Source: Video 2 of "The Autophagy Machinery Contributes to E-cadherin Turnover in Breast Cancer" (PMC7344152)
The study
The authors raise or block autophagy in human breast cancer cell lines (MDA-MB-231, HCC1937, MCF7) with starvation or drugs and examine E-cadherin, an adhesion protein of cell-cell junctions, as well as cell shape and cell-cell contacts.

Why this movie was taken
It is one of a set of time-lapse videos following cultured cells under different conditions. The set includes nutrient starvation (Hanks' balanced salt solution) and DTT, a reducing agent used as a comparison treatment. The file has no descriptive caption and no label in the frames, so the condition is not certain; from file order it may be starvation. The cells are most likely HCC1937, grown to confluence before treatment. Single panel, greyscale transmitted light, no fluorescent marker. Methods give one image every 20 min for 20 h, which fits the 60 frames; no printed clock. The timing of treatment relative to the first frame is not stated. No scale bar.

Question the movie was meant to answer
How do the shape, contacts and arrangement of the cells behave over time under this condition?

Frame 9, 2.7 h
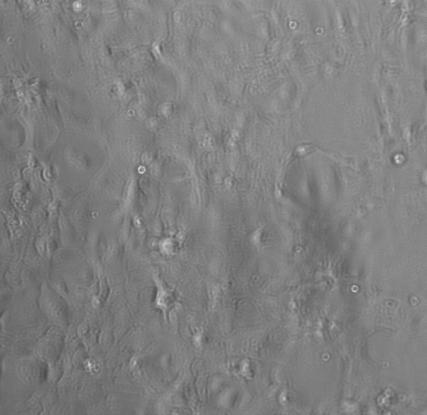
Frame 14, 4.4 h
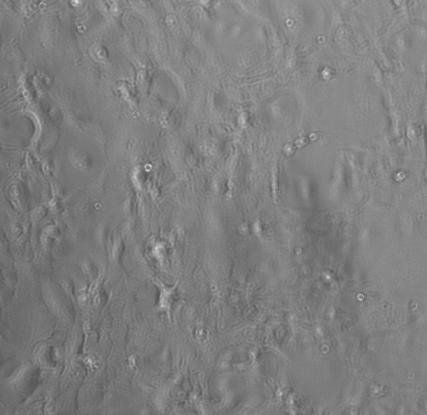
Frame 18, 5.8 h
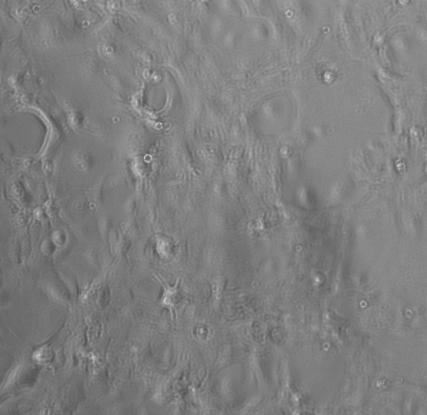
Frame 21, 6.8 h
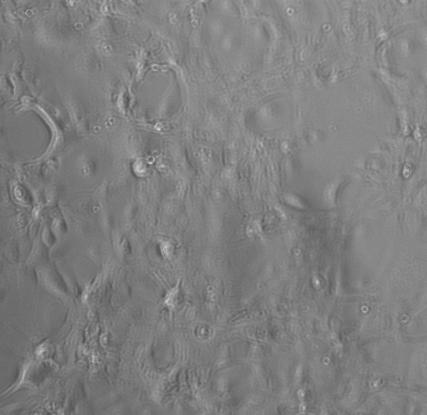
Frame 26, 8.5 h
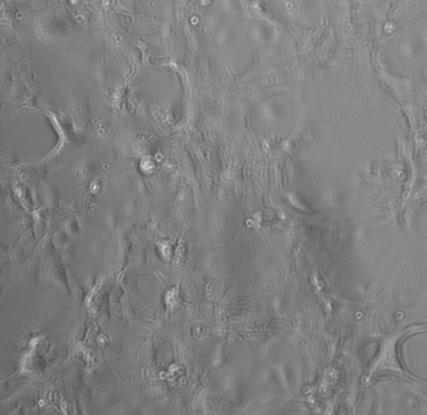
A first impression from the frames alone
The oval opening starts where a cell cluster has just turned granular, and its neighbours pull away instead of closing in. Seen: a granular, bleb-like cluster grows more prominent at 4.4-5.1 h. At 5.4-5.8 h the smooth oval appears at that spot, rimmed by the same beaded material, which moves outward with the rim to 6.8-7.1 h. Established: in healthy epithelia, neighbours usually close around a dying cell and extrude it. Inference: a dying cell may have seeded the hole because closure failed under tension. If so, death would come first at this site and adhesion loss second, the reverse of the order suggested for the web-like cell. The notes treat the beads as passive rim material.

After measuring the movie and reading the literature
A hole opens beside an old cell pile
In one time-lapse, probably of starved breast cancer cells, one hole opened beside a pile of rounded cells present from the start: its edges first drew together, then moved apart, and the film cannot show whether any cell there was dying.

The deciding tests could not be run: this film has no death marker, no membrane or tension signal and no labelled treatment. What follows is one opening of the four examined in one movie.

A hole does open beside the beaded cluster. At frames 17-18 (5.4-5.8 h) a small smooth opening appears against a beaded strand, and by frames 21-24 it is an oval whose left, upper and lower rim carries that material. After registration the left rim moves from x=138 to 118 in five frames, slowing, and outward flow exceeds 200 random centres. A second flow method ranks it fourth in the field. The motion is real.

Three parts of the first account fail. The cluster had not just turned granular: rounded, beaded cells are piled there in frames 1-3, and its texture before the opening is no higher than at frame 3. The place was not featureless: a smooth oval with an arc-shaped edge lies there from frames 7-8, over three hours earlier, and its margin later retracts. And the edges first closed in, by 28 px at one height and 12 px at another, over frames 12-18.

The best reading, at about even odds, is a tear at a weak border between piled cells and a thin smooth region. A failed attempt to squeeze out a dying cell remains possible: bead activity rises just before the opening, and in Video 1 one vivid bead burst leaves no hole. Against it, the cluster stays on the rim for about twelve hours, another granular cell seeds no hole, and none of the three other openings shows a granular seed, though two enter from the frame edge. The smooth oval may instead have been a thin cell or dome that detached.

Evidence also goes against making the closing-in a rule. Of the seven strongest divergences in this movie only this one followed clear convergence, and Video 1 has as much convergence without large holes. In Video 3 holes open among so many rounded cells that pairing means nothing.

The paper reports that starvation, like DTT, disrupts the monolayer, with gaps and shortened junctions; in the parts read it does not say how a gap begins. The nearest paper opened describes starvation-triggered extrusion that keeps the barrier; failed extrusion under tension, a leaving cell before collapse of fly epithelium and stress-driven holes are also known. What remains is one unmarked event. A caspase reporter with a membrane label, scoring every opening against random positions, would settle the order.

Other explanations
A. A dying cell seeded the hole because closure failed (first reader), about 20%. For: bead activity just before opening; drawing in, then springing back, as a failed purse-string might; in Video 1, 1 bead burst that leaves no hole. Against: no death marker; the cluster is old and persists; in this movie another granular cell (full frame about x 33, y 195) stays granular from frame 1 to about 31 with no hole at it; the contrast is 1 event against 1 event under unlabelled treatments.
B. The smooth oval was a thin cell, dome or partial gap that burst or detached; beads are its remnants, about 20%. For: curved edge hours earlier, crescent margin retracting. Against: no height information either way.
C. Focus or drift artefact, about 2%. Against: registration, two flow methods, hole persists to frame 60.
D. Cells simply migrate apart, about 3%. Against: the slowing, many-sided retraction; not excluded at 20-min sampling.

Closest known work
Nearest opened: PMC13621968 (passages; preprint). HBSS starvation of MDCK and 16HBE triggers one wave of extrusion peaking at 2 h, back to baseline by 4 h. Same: starvation, live phase imaging, sheet of epithelial cells. Differs: the authors present it as barrier-preserving; here a hole opens at 5.4-5.8 h. What is left as new: one observed opening with drawing in before it, cause unknown.
PMC12247696 (passages): raised tension in APC-mutant MCF10A impairs extrusion and gap closure under laser-injured cells. Same: failed closure, breast epithelial cells. Differs: the injured cell is retained; no growing hole in the passages read.
PMC10108703 (passages): in EGFR-mutant fly embryos one condensed cell leaves first, then more, and the head epithelium collapses. Same: a dying cell precedes sheet failure. Differs: in vivo, EGFR loss.
PMC13469578 (passages): model of hole nucleation by local strain at topological defects. Differs: model, no death or starvation.
Not opened (abstract openings only): PMC11525174, rupture of monolayers; PMC7810754, extrusion sealed by neighbours.

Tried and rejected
Automatic detection of hole onsets by low texture: rejected, it also marked 10-22% of Video 1, which has no large holes, so no unbiased death-to-hole statistic. First two-movie flow run gave no output; replaced by a half-resolution method. Convergence as a predictor of opening: weak here (8.5% against 5.7%) and below the base rate in Video 1 (4.4% against 5.8%), not claimed. Granularity as a death sign: rejected, small and confounded by focus. Random centres in a check were compared with a site chosen after seeing it, so its rank is descriptive, not a p value.

